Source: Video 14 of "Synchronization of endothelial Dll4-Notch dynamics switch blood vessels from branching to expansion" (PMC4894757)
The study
The authors follow expression of the Notch ligand Dll4 in endothelial cells of sprouting blood vessels, using mouse embryonic stem cell-derived embryoid bodies, mouse retinas and computer simulations, at different Vegf and Dll4 levels.

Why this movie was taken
It is an additional example of the high-Vegf condition. A 3Dll4-dVenus embryoid body (one extra Dll4 copy carrying the reporter) is cultured in 3D collagen I with 500 ng/ml Vegf; normal is 50 ng/ml. dVenus is a destabilised yellow fluorescent protein (half-life about 15 min) reporting Dll4 expression, shown as an intensity heatmap: dark blue is low, purple, pink and red are higher. Confocal z-stacks every 30 min; the printed clock runs from 0 to about 18.6 h. Scale bar 20 µm. Single panel. Grey spheres are 10 µm Imaris tracking volumes placed by the authors, not cells; lines are their tracks (line colour code not stated). The sequence may replay with overlays added; check the clock.

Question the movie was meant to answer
How do reporter intensity in neighbouring sprout volumes and the position of the sprout tip change over time under high Vegf?

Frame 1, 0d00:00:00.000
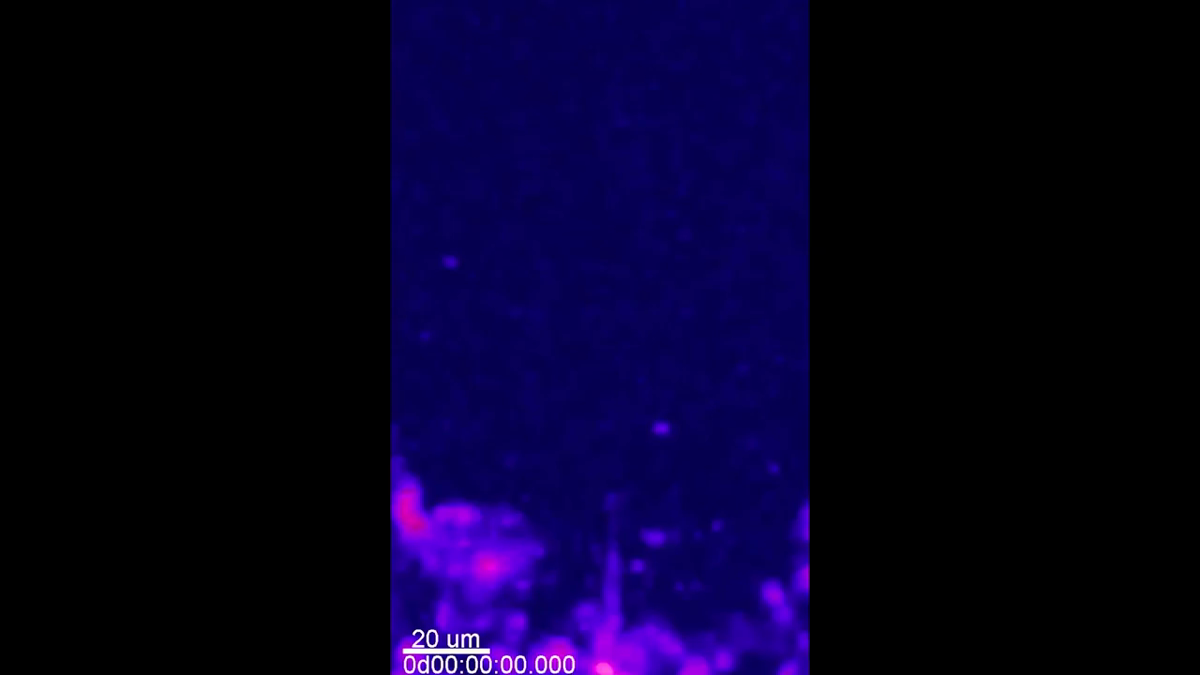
At the edge of this embryoid body, endothelial cells are beginning to invade the collagen. Vegf, acting largely through Vegfr2, promotes motility and raises Dll4. Dll4 on one cell activates Notch in the cells it touches, which lowers their Vegf receptor signalling and, in turn, their Dll4. In other sprouting vessels, this lateral inhibition tends to separate Dll4-high tip cells from Dll4-low stalk cells, although cells can swap positions. Here Vegf is ten times normal, which should strain that selection; in simulations at ten times normal Vegf, neighbouring cells oscillate in synchrony [PMC2762315]. Because dVenus decays within about 15 min, its signal can fall as well as rise between 30-min stacks, so the movie can ask whether neighbours diverge or change together, and whether the tip advances.

At the start, expression is uneven: a few stronger dVenus foci sit within weaker masses at the body's margin. One slender process, probably an early sprout or a cell protrusion, reaches roughly 25 to 30 µm beyond the margin at its base; its base is strong and its distal end faint, so the leading end is not the Dll4 maximum, though thinness also weakens its signal. The gel ahead holds only small specks, perhaps cell fragments. Cells with little Dll4 would go unseen, and individual cell borders cannot be resolved.

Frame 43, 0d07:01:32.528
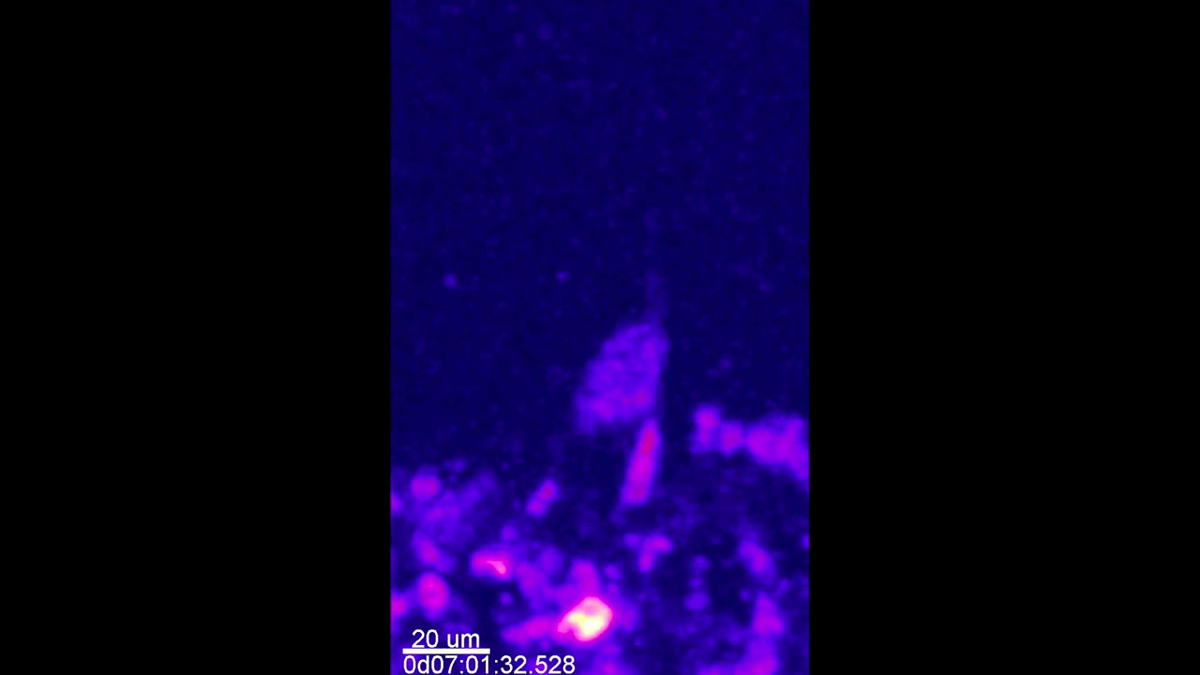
The sprout has now invaded the gel, in a fast push followed by a recoil. The slender process seen at the start was probably its leading protrusion, since a dVenus-positive body filled the same path within half an hour. Its front advanced fastest between about 2.5 and 4 h, gaining some 36 µm as the body stretched into a narrow rod roughly 45 µm long with a fine tip. By 4.5 h about 15 µm of this was lost as the tip withdrew and the rod broadened into a wedge, which held until a faint protrusion reached ahead again from 6.5 h. This stretch, recoil and re-extend sequence fits an endothelial cell pulling itself through collagen, probably by actin-driven protrusion and contraction.

A dVenus-positive column, probably a second cell, rose from the base to meet the rod by 4 h, freed itself and drew alongside. By 6 h the fine leading protrusion stood above this column, so it may briefly have taken the lead. The two had similar dVenus through 5.5 h; from 6 h the broad first body was weaker than the column. Now a slim, stronger volume lies behind a weak, broad front, either the column sliding back or another arrival. If these are two cells, Dll4 leads from behind the tip, but spreading also dilutes the front's reporter. One body near the sprout's base has stayed very bright since about 1 h, suggesting sustained expression, though a dying, autofluorescent cell is possible.

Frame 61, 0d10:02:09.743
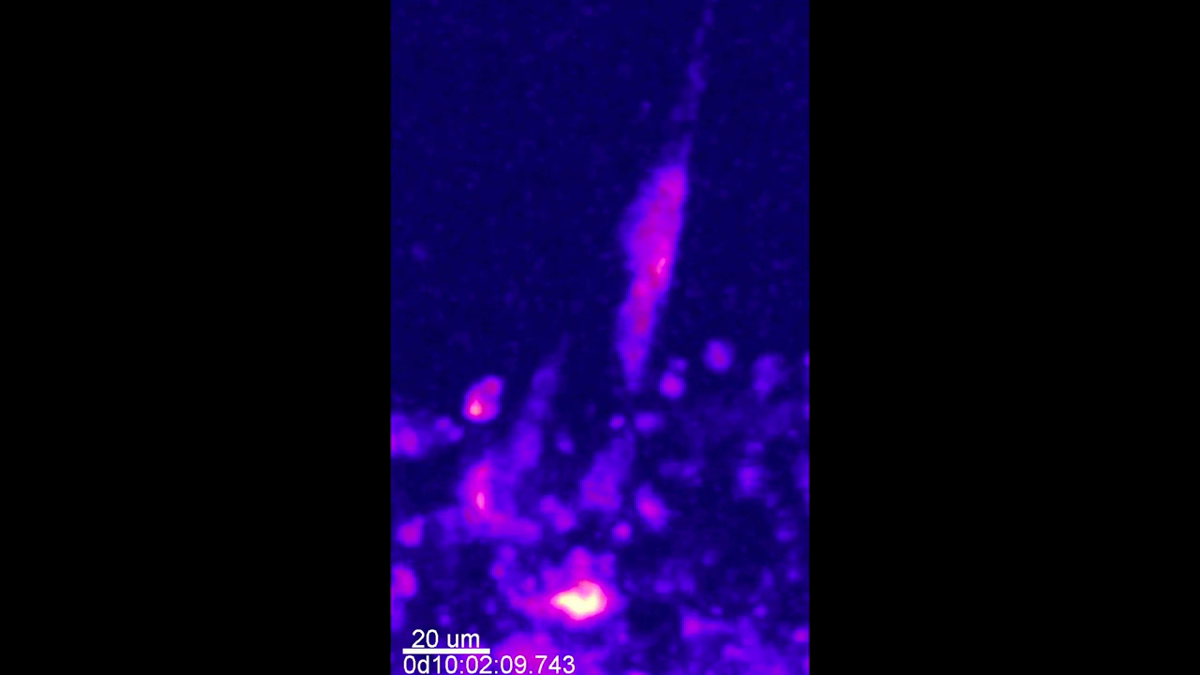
The sprout has made its biggest advance so far. The front cell body crept from 7 to 8.5 h, then moved roughly 20 µm in the next hour; by 10 h it trails behind a long leading protrusion that reaches the edge of the view. Spreading then narrowing again fits another protrude-and-contract cycle.

dVenus behind the front fell sharply at 8 h and was strong again at 8.5 h, a swing its short half-life allows, though a cell arriving from the base could replace the first. The front strengthened from 8.5 h, and by 9.5 h the follower had closed up, forming one spindle with similar expression throughout. The follower's lead was therefore transient, and the closed gap weakens my idea of a Dll4-low cell between them. Neighbours rising together would fit high Vegf overriding lateral inhibition, but narrowing also concentrates the reporter.

Beside this sprout, a weaker process now extends from a bright focus, probably a second sprout.

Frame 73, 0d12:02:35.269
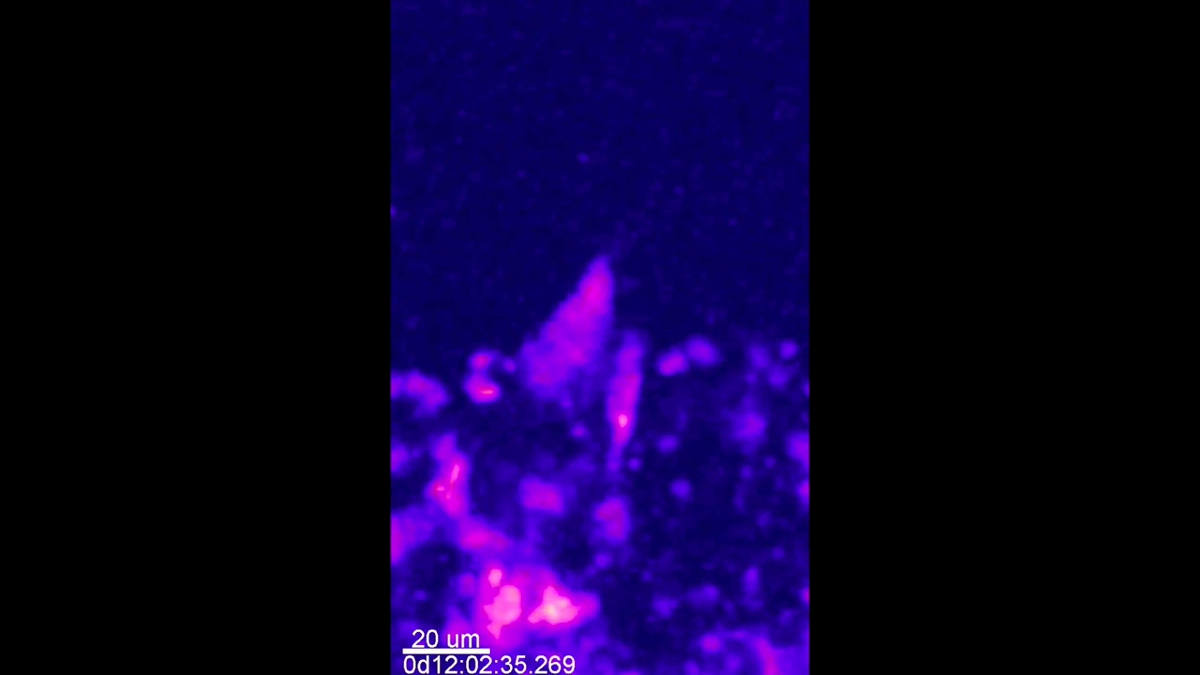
The sprout is now losing ground: its long leading protrusion shortens and nearly disappears, and its front body pulls back about 20 µm in two hours, mostly after 10.5 h. The second process reached the first sprout's front at 10.5 h, and by 11 h the two formed an inverted V joined at the tip. By 12 h a broad wedge led on the second sprout's side, while a slim body had slid back toward the base. Either the newcomer took the lead, or the original front cell shifted onto that arm; with borders unresolved, I can't tell which. Retraction probably reflects lost adhesion ahead plus actomyosin contraction.

A narrow break reappearing in the spindle at 10.5 h supports two cells there. The two arms had similar dVenus at 11 h; now the retreating body is locally stronger, so high Dll4 does not guarantee the lead. The very bright basal body has dimmed while a neighbouring focus strengthened, making stable autofluorescence less likely.

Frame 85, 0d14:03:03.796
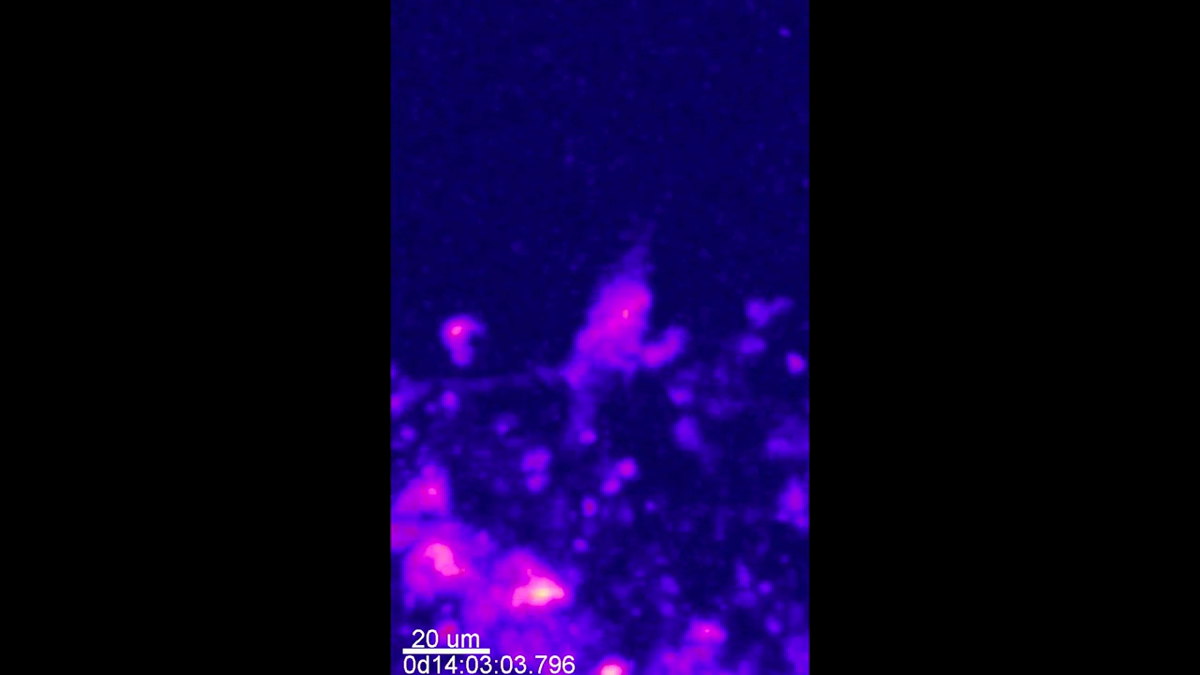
The sprout's two bodies have regrouped into one front, after first losing more ground. By 12.5 h the leading wedge had pulled back about 10 µm and rounded up, while both bodies sent arms sideways. At 13 h they met in a thin, branched sheet with little forward extension, as if protrusion had lost its direction; by 13.5 h this had gathered into a compact body. Now it is narrowing, with a faint new protrusion reaching ahead and a thin lateral strand, probably a retraction fibre or filopodium.

The slim body's return argues against permanent loss of its place at the front, though the cells may overlap rather than fuse.

dVenus weakened across most of the spread sheet, was moderate and fairly even at 13.5 h, and now peaks near the front. Neighbours changing together fits high Vegf weakening lateral inhibition, but thinning and compaction could produce the same swing. The very bright focus at the side arm's end separated again, so it may be a neighbouring cell or fragment rather than part of the sprout.

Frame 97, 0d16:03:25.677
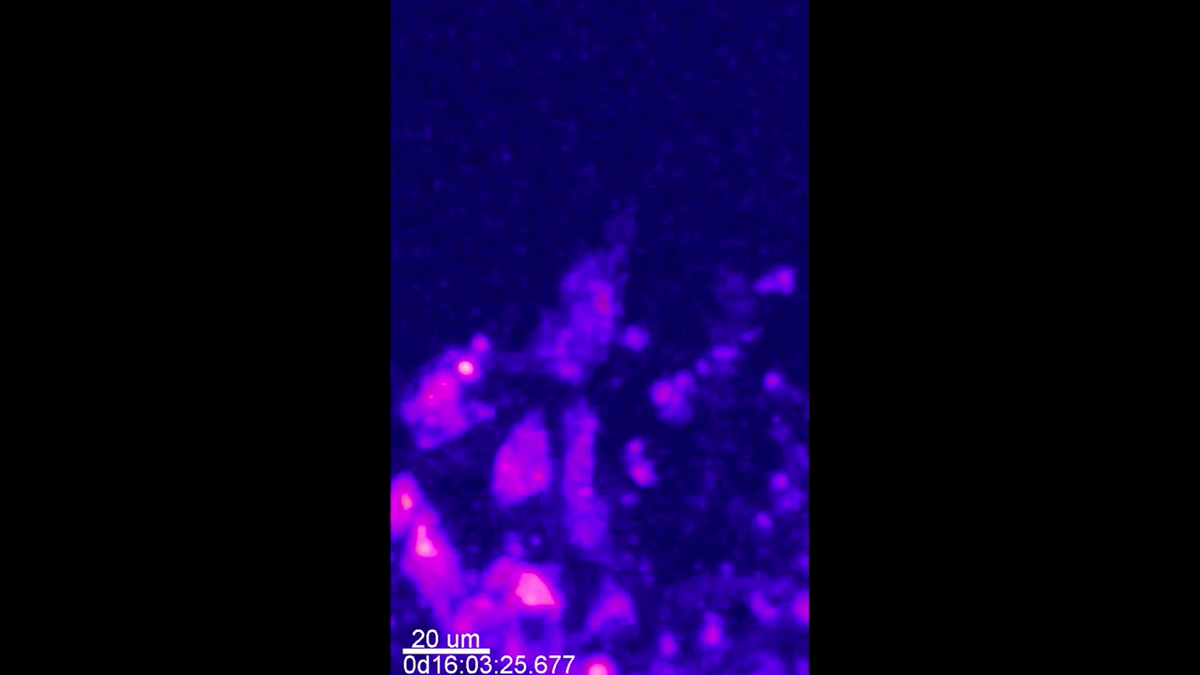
The sprout is being refilled from behind while its front stalls. The compact front spread out and weakened by 15 h, when a rounded body became distinct at its rear. By 15.5 h the front was again a narrow spindle with a fine protrusion, yet it has barely gained ground. A plump body now lies behind it, either the rounded one sliding back or a cell arriving from the margin. Beside it is a slim rod, probably a recruit: a process reached out from the base at 15 h, and a faint column filled this path before the rod appeared. Another dVenus-strong body has moved out to meet the isolated bright focus.

dVenus at the front stayed low even after it narrowed, so thinning alone explains the drop poorly, and Dll4 expression probably fell. The followers are now stronger, so front and rear have diverged, weakening my reading of uniform swings. Notch activated by Dll4-high neighbours could cause this, but a dark gap separates most of them from the front, leaving contact uncertain.

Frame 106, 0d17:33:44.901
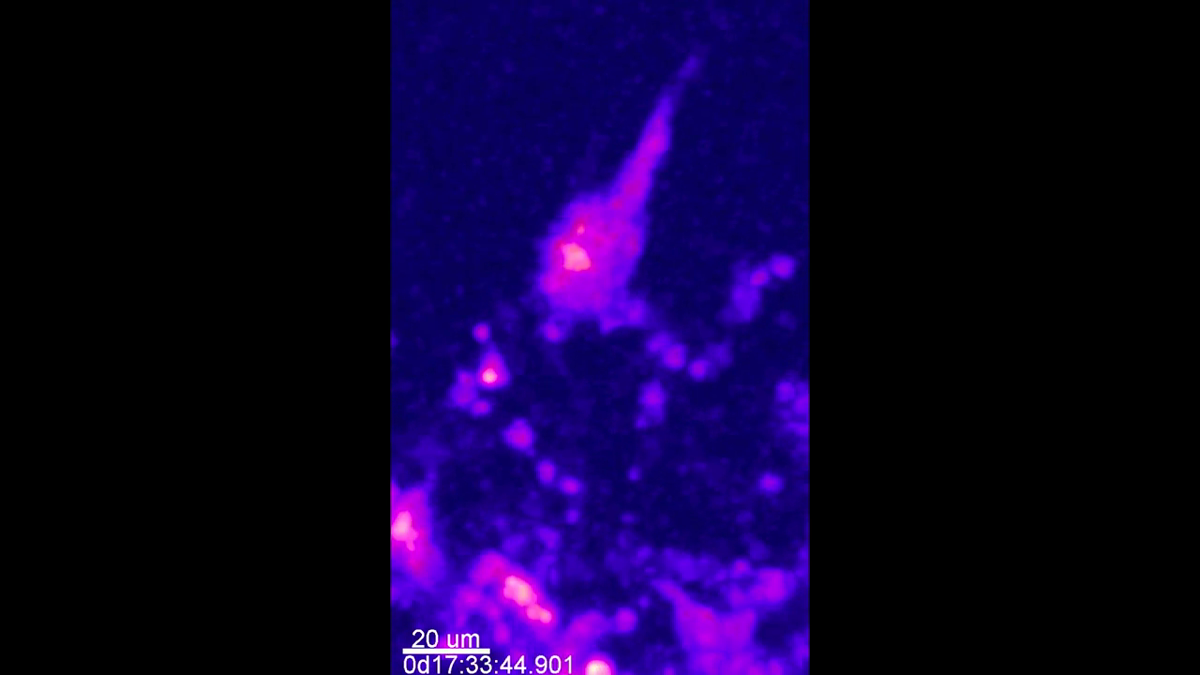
The followers have caught up with the front, and the sprout is advancing again. By 16.5 h a broad follower touched the front's rear, while the dVenus-strong side body stretched toward its tip; by 17 h they had converged into one mass, although separate cells may simply overlap. A fine protrusion lengthened ahead throughout. It has now thickened, while the mass has moved forward and drawn in its tail, probably by actomyosin contraction against collagen adhesions. A gap of roughly 50 µm back to the margin holds only specks, so any cells bridging it have little Dll4, or the group has detached.

The bright focus stayed behind, supporting its being a separate cell or fragment.

dVenus rose at the front as contact became likely, which fits Vegf keeping Dll4 high. It does not rule out inhibition by those neighbours, because Notch feedback on Dll4 is slow: in cultured endothelial cells at low Vegf, Dll4 mRNA rises and falls over 4 to 5 h [PMC4894754], and contact here is at most about an hour old. Overlap adds signal in the mass, but the strengthened protrusion suggests expression rose too, unless a stronger cell moved into it.

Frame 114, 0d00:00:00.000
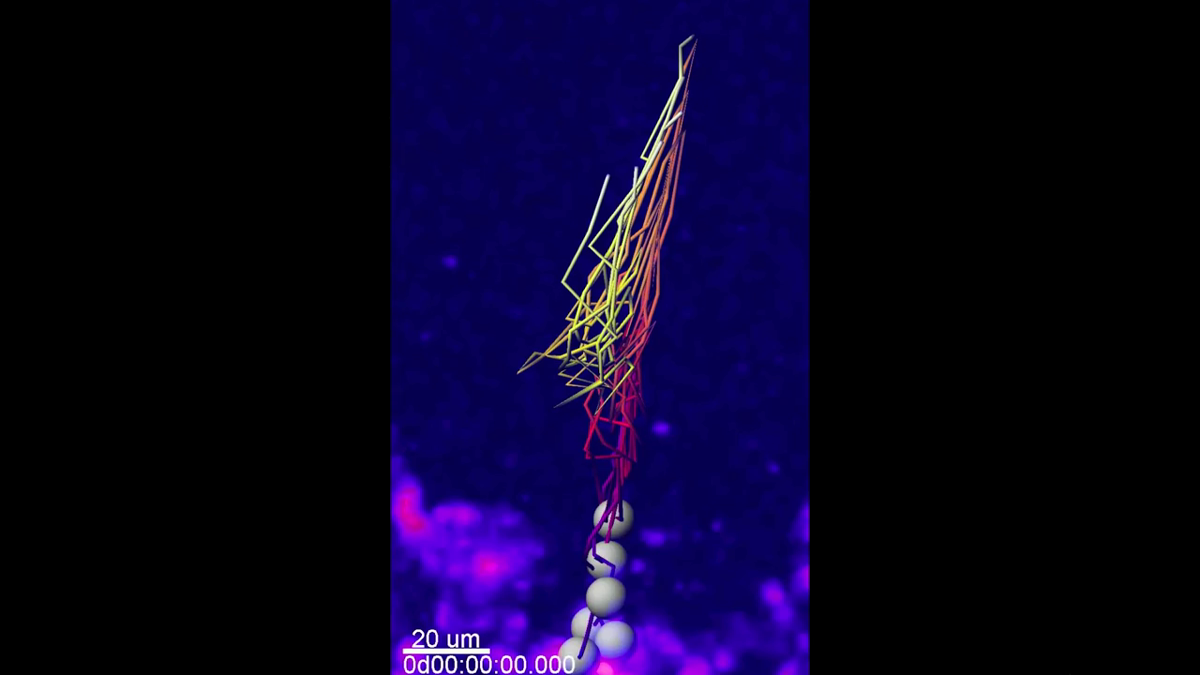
The front group is now separating into several advancing cells, so two probably share the lead. By 18 h the mass had elongated and put out a second fine protrusion beside the first. By 18.5 h it had resolved into two spindles side by side, each with its own leading protrusion, and a slim body behind. This supports overlap rather than fusion. The thickened protrusion's place is now filled by a spindle-shaped body, as if a cell body had followed it forward.

The strongest dVenus focus in the mass had faded by 18 h. Both spindles now express it at similar average levels, higher than in most earlier stages of the front, with a stronger local peak in one. This fits weak tip selection under high Vegf, although Notch activity is not measured.

The clock has now reset, so the apparent return to the margin is replay. Six tracking volumes line the initial process, packed about 9 µm apart from its leading end, closer together than separate cells need be, so they probably sample distances behind the tip rather than mark cells. Their tracks reach roughly 110 µm ahead, with a tangled middle stretch matching the stalls and retreats noted earlier.

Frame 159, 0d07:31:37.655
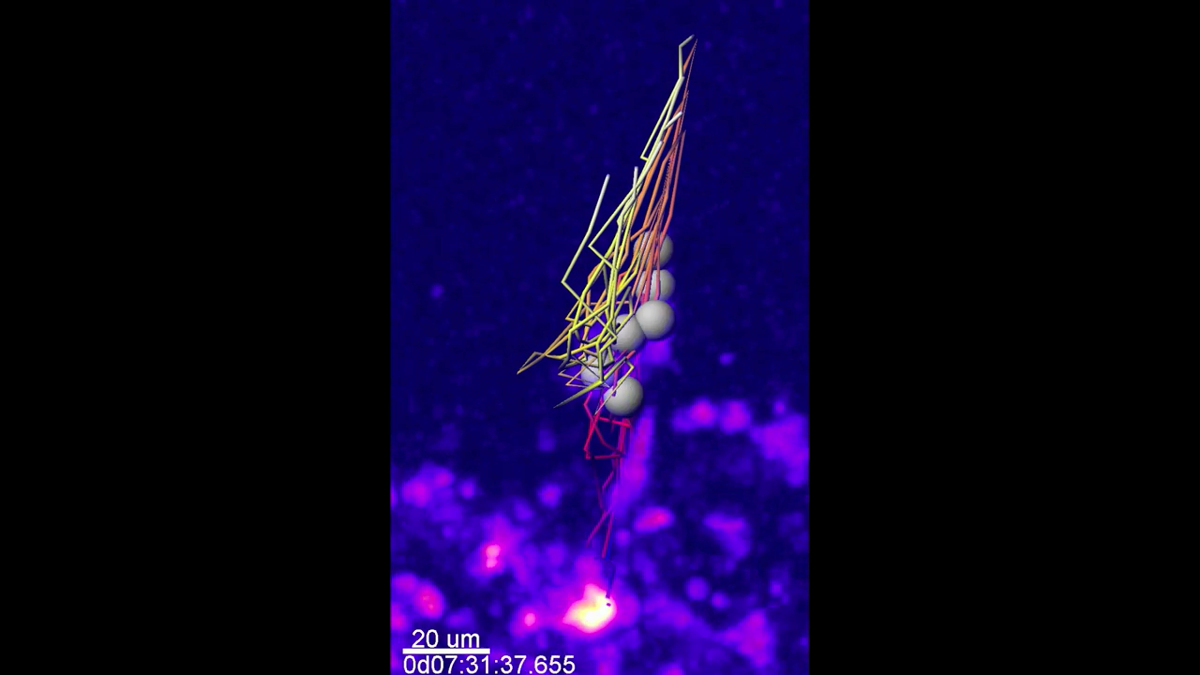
This is the first 7.5 h replayed. The sprout front migrates into the collagen as a body rather than lengthening from a fixed base: its first and last volumes both move about 60 µm, and a gap opens behind the front body by 3 h. The volumes are packed back from the leading end, however, so the last one probably marks a distance behind the tip, not the rear of a cell. The front gains about 36 µm from 2.5 to 4 h, loses about 18 µm by 4.5 h, holds to 6 h, then gains some 17 µm by 7.5 h. The string of volumes shortens from about 45 µm at 3 to 4 h to about 20 µm at 6.5 h and spreads sideways over two arms, as expected if the front contracts and regroups before it protrudes again. The front volume dips at 6.5 h while a faint protrusion reaches beyond it, so that dip is probably not a true retreat.

The spheres now hide much of the sprout's dVenus. Rear volumes cover the column from the base until about 6.5 h, but the slim body behind them at 7 h seems mostly untracked, so neighbour comparisons may then omit it. The strong basal body also stays untracked; it brightens further by 7.5 h yet shifts less than 15 µm, so high Dll4 there does not accompany comparable advance.

